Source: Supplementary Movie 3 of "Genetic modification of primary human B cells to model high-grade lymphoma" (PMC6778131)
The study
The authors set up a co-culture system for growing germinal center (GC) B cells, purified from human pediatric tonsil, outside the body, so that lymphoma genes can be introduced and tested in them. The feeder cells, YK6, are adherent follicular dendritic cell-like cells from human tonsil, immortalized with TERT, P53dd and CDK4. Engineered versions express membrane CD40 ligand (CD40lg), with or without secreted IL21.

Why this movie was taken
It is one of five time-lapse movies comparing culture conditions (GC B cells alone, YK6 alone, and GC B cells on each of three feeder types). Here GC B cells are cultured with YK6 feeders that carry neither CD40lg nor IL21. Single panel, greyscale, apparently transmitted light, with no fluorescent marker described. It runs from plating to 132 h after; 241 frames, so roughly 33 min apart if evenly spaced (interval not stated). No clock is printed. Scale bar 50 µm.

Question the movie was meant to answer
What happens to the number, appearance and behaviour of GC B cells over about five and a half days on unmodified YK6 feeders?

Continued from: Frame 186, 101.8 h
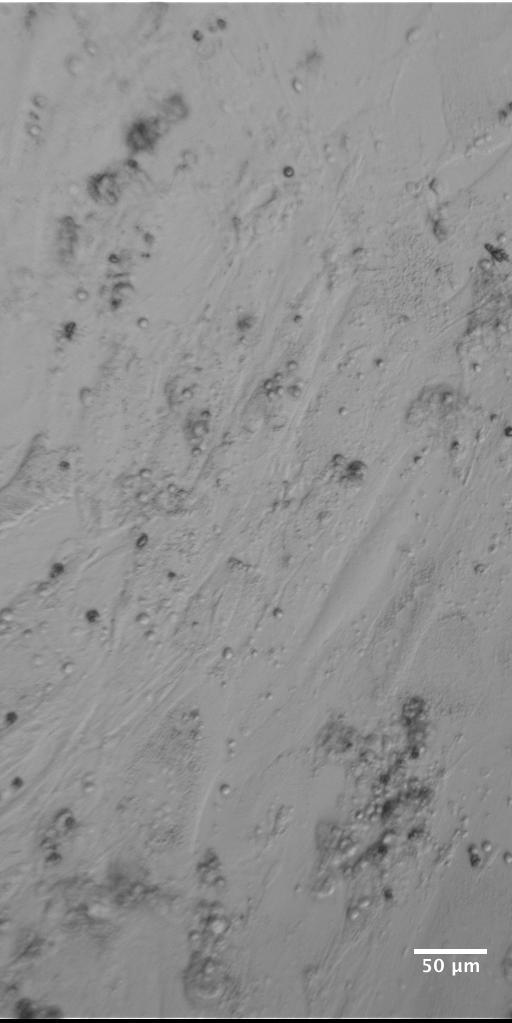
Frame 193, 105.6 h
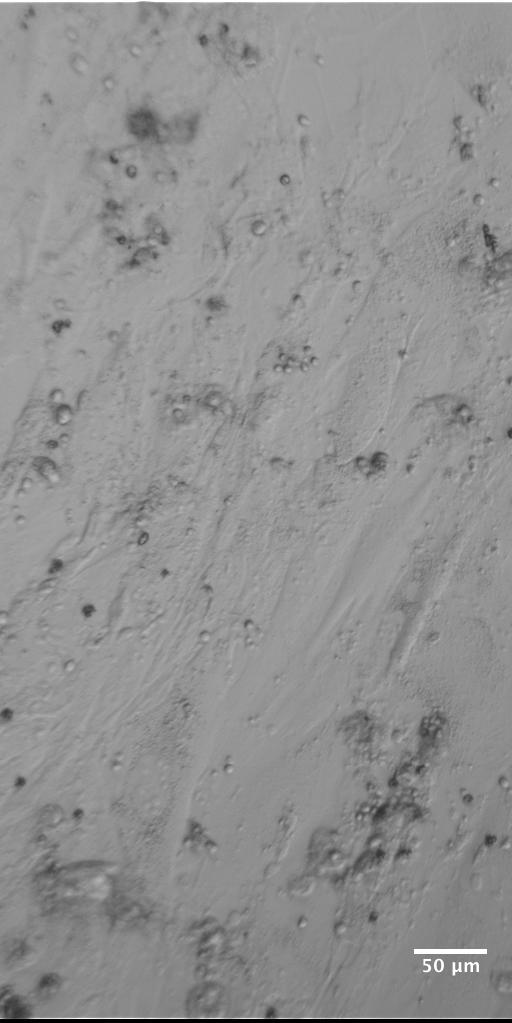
The YK6 layer keeps regrouping the B cells that ride on it, with still no expansion. Near the centre, a loose group stretches out around 103.4 h, then draws into a rosette of roughly eight B cells by 104.5 h, displaced about 25 µm overall. This is the group of about eight that came into view near 65 h, so it has travelled as a unit for some 40 h without adding cells, far longer than a germinal-center division cycle. Another row of cells gathers into a clump by 105.0 h. Rearrangement of existing cells, probably by sliding feeders plus B-cell adhesion, explains this better than division. The oval dark cell and several other dark cells barely move.

A dark rounded body in a sparse region opens into a ring by 102.8 h and by 103.4 h is only a pale, angular remnant with single small cells nearby, suggesting a retracted or fragmenting feeder that sheds attached B cells. Its larger neighbour persists.

Lower in the layer, a feeder pulls into a stiff, fibrous band about 50 µm long by 104.5 h, probably contracting against residual adhesions. A smooth 11–12 µm sphere appears elsewhere by 105.0 h: perhaps a bleb, or a swollen or enlarged B cell.

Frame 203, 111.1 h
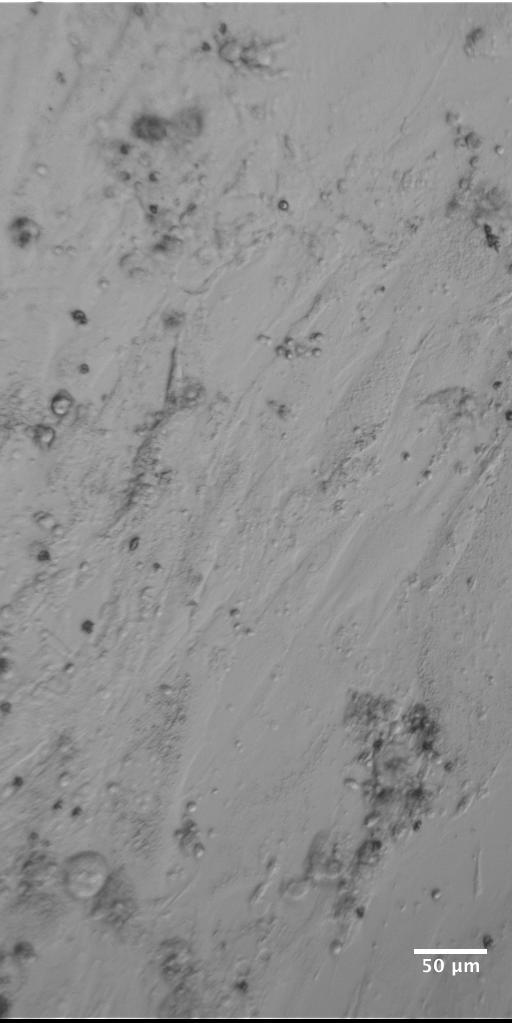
The YK6 feeders convert tension into rounding and collapse, while the B cells are regrouped without expanding. The stiff, fibrous feeder lower in the layer draws into an oval dome by 106.7–107.2 h and becomes a sphere about 30 µm across by 108.3 h. It is still round at 111.1 h, so contraction led to detachment or swelling; delayed mitosis is possible.

In a previously crumpled feeder region, two touching smooth spheres stand out from 106.7 h and give way to a ragged body with radiating fibres at 111.1 h. Blebs that collapsed onto residual adhesions fit, although respreading daughters cannot be excluded. Elsewhere a taut process about 45 µm long is visible by 109.5 h, and the granular feeder border below it condenses, probably through actomyosin pulling.

The clump gathered by 105.0 h has dispersed by about 110 h, while the rosette only loosens in place. The large lower clump tightens, and fewer bright B cells are resolved there, reflecting packing, death or focus.

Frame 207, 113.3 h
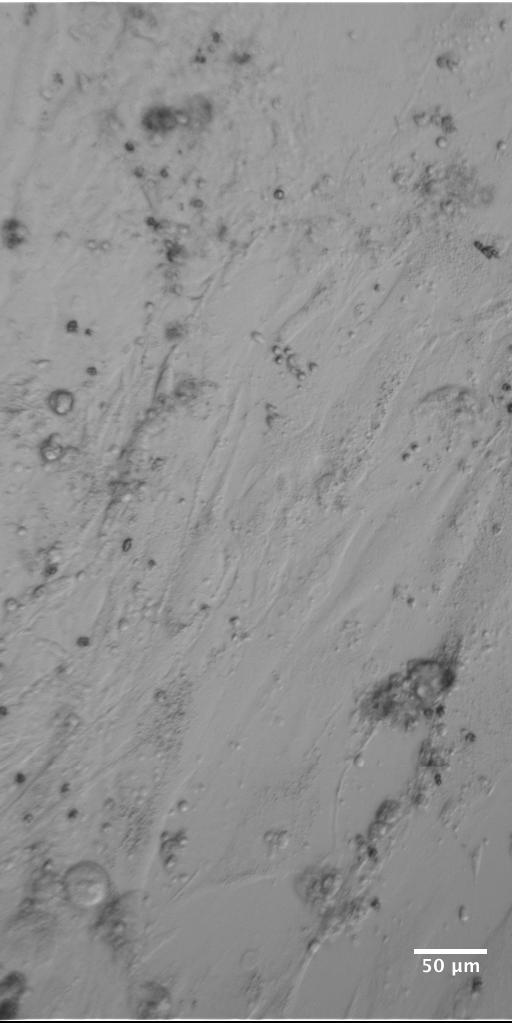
The large lower clump comes apart through what is probably feeder contraction, showing that stroma, more than B-cell adhesion alone, holds it together. By 111.7 h its upper part has pulled away from a chain of B cells and feeder bodies below. It then compacts over the next 1.5 h into a dense mass about 60 µm long, displaced roughly 50 µm. A smooth gap opens between them, bordered by a thin, bowed edge from about 112.2 h. That shape fits a tear in the YK6 layer, its margin under actomyosin tension between two anchor points; a very thinly spread feeder filling the gap is possible. The B cells are carried along or stranded on the margin, with no expansion.

The ragged feeder loses its radiating fibres by 112.8 h and leaves only small bodies, making respreading daughters less likely. The 30 µm sphere has now stayed round about 5 h, favouring delay or damage over ordinary mitosis. The rosette rearranges from a loose cluster into a bent row without obvious gain.

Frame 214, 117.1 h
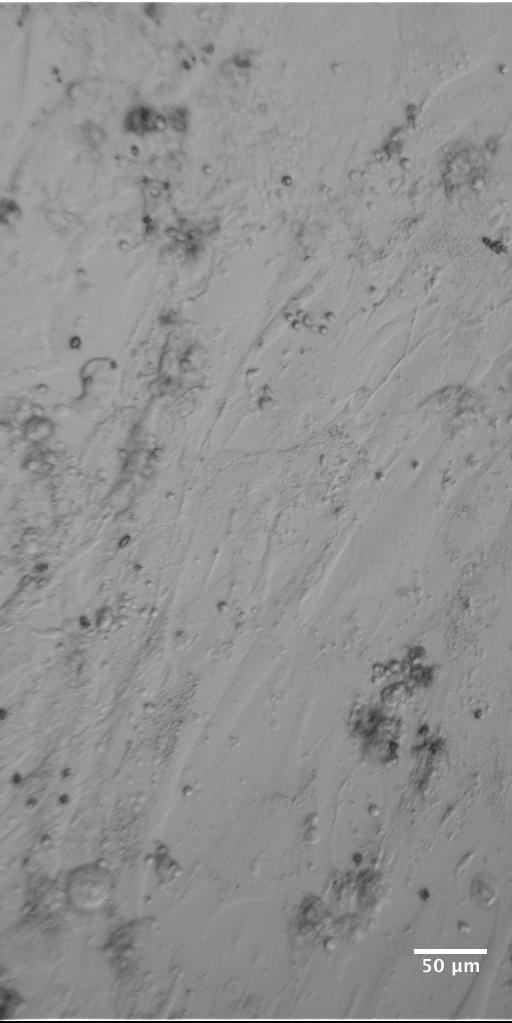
The YK6 feeder structure holding the large lower clump fails, scattering B cells without any sign of expansion. A smooth sphere, about 24 µm across, emerges from the clump at 113.9 h and is nearly 30 µm by 115.5 h, but collapses or becomes hidden by 116.0 h. This is probably a swollen feeder or giant bleb losing volume, since no daughters are resolved.

In that same half hour, the chain of B cells linking the clump to the lower mass breaks. Its two parts draw apart, with thin taut strands still spanning the break at 116.6 h. A stretched feeder losing its hold explains this best, and the timing hints that the same cell collapsed. The bowed margin opposite persists, so it is anchored independently.

By 116.6 h the clump has split, exposing individual round B cells in its upper part, so packing did contribute to the apparent loss I noted at 111.1 h. Elsewhere, a straight process at 116.6 h is replaced by a hooked one at 117.1 h, perhaps recoil after detachment. The 30 µm feeder sphere remains round after about 9 h.

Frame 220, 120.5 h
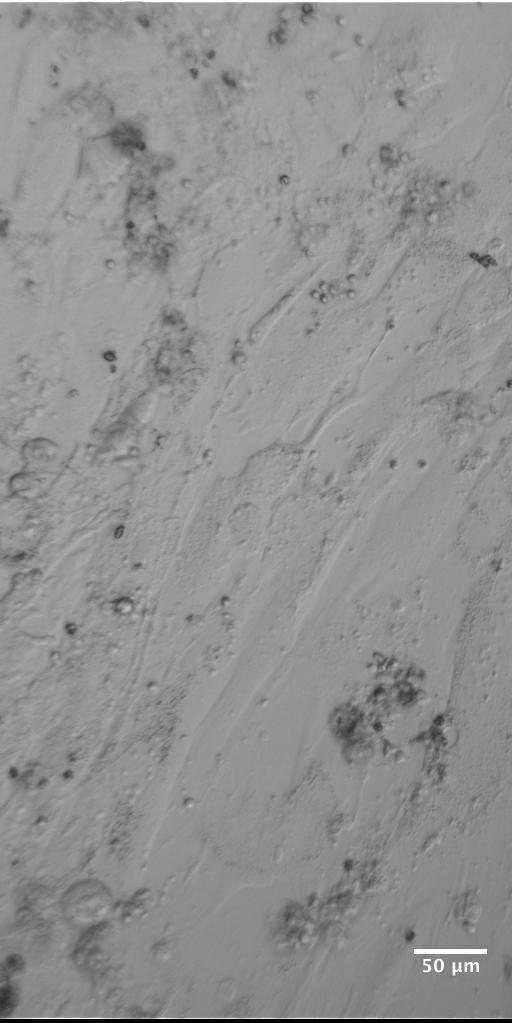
The YK6 feeders are again pulling on one another and carrying B cells along, with no sign of B-cell expansion. A feeder process next to the rosette straightens into a taut rod roughly 50 µm long by 118.2 h. The rosette, still roughly eight B cells, shifts about 25 µm toward the rod's end by 118.8 h, then slips partly back by 120.5 h. Moving as a group and reversing fits attachment to a tensed feeder better than independent crawling.

In mid-layer, a faint feeder margin bows by 118.8 h and becomes a thick, sinuous ridge, well over 100 µm long, by 120.5 h. The edge is probably slackening, curling or ruffling, although a small focus change could sharpen it. The upper clump pivots, and by 120.5 h shows straight strands at one side, suggesting traction on neighbouring stroma.

The hooked process is gone by 117.7 h, so it may have been loose material rather than the recoiling process I suggested. The 30 µm sphere is still round after about 12 h, making ordinary mitosis still less likely.

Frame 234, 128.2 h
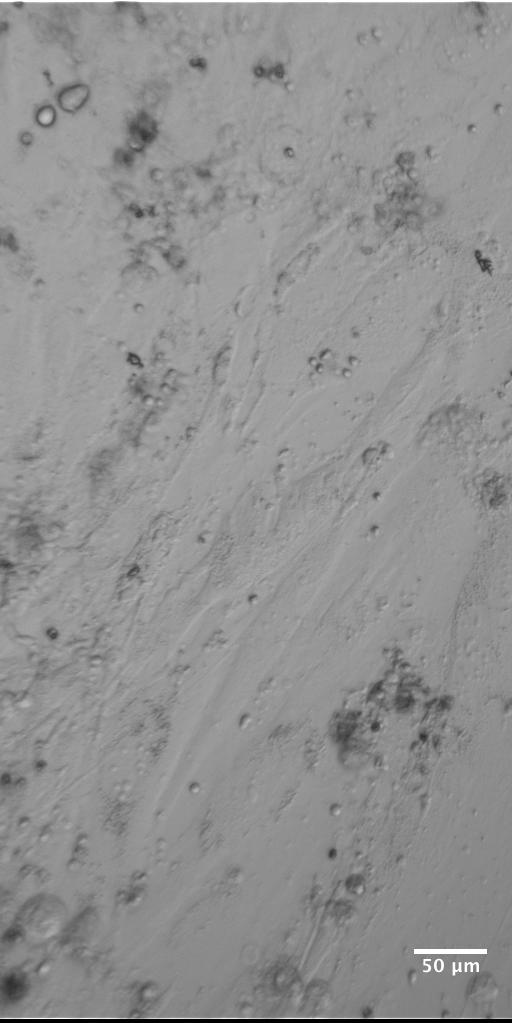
The YK6 feeders release tension built up earlier and keep pulling B-cell groups apart, with no sign of B-cell expansion. The sinuous ridge straightens into a taut rod about 100 µm long by 121.5 h, thins and shortens by 124–125 h, and is gone by 127.0 h, so its edge was first under load, then probably released and flattened. The rod beside the rosette also slackens, becoming a broader granular body by 125.4 h. The rosette parts from it by 123.2 h and still holds about seven or eight B cells, so the group outlasts that contact.

The lowest clump splits from about 123 h, its halves separating while straight feeder strands still span them. The upper B-cell column breaks into smaller groups by 127.0 h.

Two paired feeder spheres blur into granular material by 123–124 h, probably collapsing, whereas the 30 µm sphere remains round after about 20 h. Elsewhere a thin, arched feeder edge pulls back into a crumpled body at 127.0 h, and by 127.6 h three smooth, dark-rimmed bodies of unequal size lie in its place. They probably come from that retracting feeder, as blebs or detached pieces, and are not new B cells.

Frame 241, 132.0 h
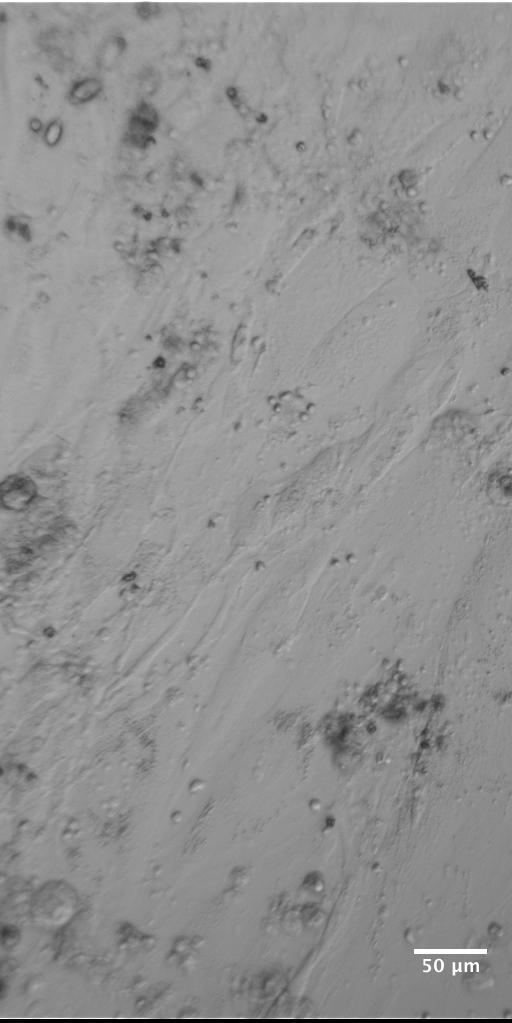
The culture ends with B cells still being rearranged by YK6 stroma and no expansion. The rosette opens from a compact cluster into an arc of about seven or eight B cells and shifts roughly 40 µm. Two nearby dark cells move about 35–45 µm in the same general direction, meeting, parting and meeting again, so sliding stroma probably carries both groups. Below the large lower clump, feeder strands are straight and granular by 132.0 h, suggesting continuing traction.

At the layer's edge, a granular feeder patch condenses from 130.9 h and contains a dark, rough-edged rounded body about 25 µm across by 132.0 h, probably a retracting or dying feeder. The 30 µm sphere is still round after nearly 24 h, so arrest or damage is likelier than ordinary mitosis. The smooth dark-rimmed bodies shift and change outline, consistent with loose vesicles or feeder pieces.

From several hundred B cells at plating, perhaps a quarter to two-fifths remain distinguishable and none form a growing colony. On feeders that also make CD40 ligand, by contrast, some clumps enlarge by this time, and with CD40 ligand plus IL21 the B cells fill the field. Unmodified YK6 apparently provides attachment but not an effective proliferative signal, though viability was not measured.

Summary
Germinal-center B cells depend on T-cell help, chiefly CD40 ligand and IL21, which unmodified YK6 stroma lacks. At plating, several hundred round B cells lay scattered over thinly spread feeders. By 16.5 h the YK6 cells had realigned and B cells sat along them in rows and clumps, with about two-thirds as many distinguishable. Most of the fall was over by about 41 h, and many later cells were dark, which would fit apoptosis or quiescence.

The feeders produced most of the motion throughout. They slid, contracted and rounded, carrying B-cell groups, pulling them apart and regrouping them. Several went through division-like sequences: two became waisted together (39.0 h), one split into two touching bodies (44.6 h), and one elongated, furrowed and formed two touching spheres (92.4–94.0 h). Others blebbed, crumpled or frayed (50.1, 52.2, 74.8, 101.2 h). A large clump split as the stroma under it apparently tore or retracted (111.7–116.6 h). At 132 h some B cells remained attached, but no colony had grown. Adhesion probably held them without an effective proliferative signal.

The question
Answered for growth, partly for survival. Distinguishable B cells fall from several hundred to perhaps a quarter to two-fifths of that (compare 0.0, 16.5, 41.2 and 132.0 h). They shift mainly in groups or drift slowly, with no clear sustained crawling, and no clump grows. Companion cultures show what growth would look like: on CD40lg feeders a few clumps enlarge late, and on CD40lg-IL21 feeders B cells enlarge and fill the field. The missing signals therefore account well for the lack of expansion. They do not explain the early loss, because B cells on CD40lg-IL21 feeders also thin out before they multiply, while B cells alone keep their early numbers. The exact loss is uncertain: this is one field, field and focus jump at 28.6–29.1 h and 39.0–39.6 h, cells overlap in clumps, and feeder texture can resemble B cells. Early shrinkage is not evident. Death, detachment and quiescence cannot be separated without a viability marker, and balanced division and death remain possible.

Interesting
1. Some YK6 cells stay round far beyond ordinary mitosis: about 9 h (29.7–38.5 h) before apparently dividing, about 15 h to 49.5 h before blebbing, about 21 h (68.2–89.1 h) before spreading again undivided, and nearly 24 h from 108.3 h. Large rounded cells also appear when YK6 grows alone, so B cells are not required. P53dd may let delayed or damaged cells persist, but swelling or detachment could look similar. The durations are fairly certain, the cause is not. Test with labelled histone and a membrane-integrity dye, comparing feeders with and without P53dd.

2. Feeder tension seems to shape B-cell clumps: the large clump split while taut strands spanned the break (116.0–116.6 h). Clumping may therefore be a poor measure of B-cell growth or attraction. Moderately sure. Test with B-cell-sized beads, integrin blockade, and myosin inhibition in feeders.

3. One group of about eight B cells can be followed from about 67 h to 132 h, stretching, packing and opening into an arc, yet it ends with seven or eight. Over some 65 h that leaves little room for net growth. It could be a surviving, quiescent group or attached dead cells. Fairly sure of its persistence, unsure of viability. Test with a live caspase reporter and division-tracking dye.

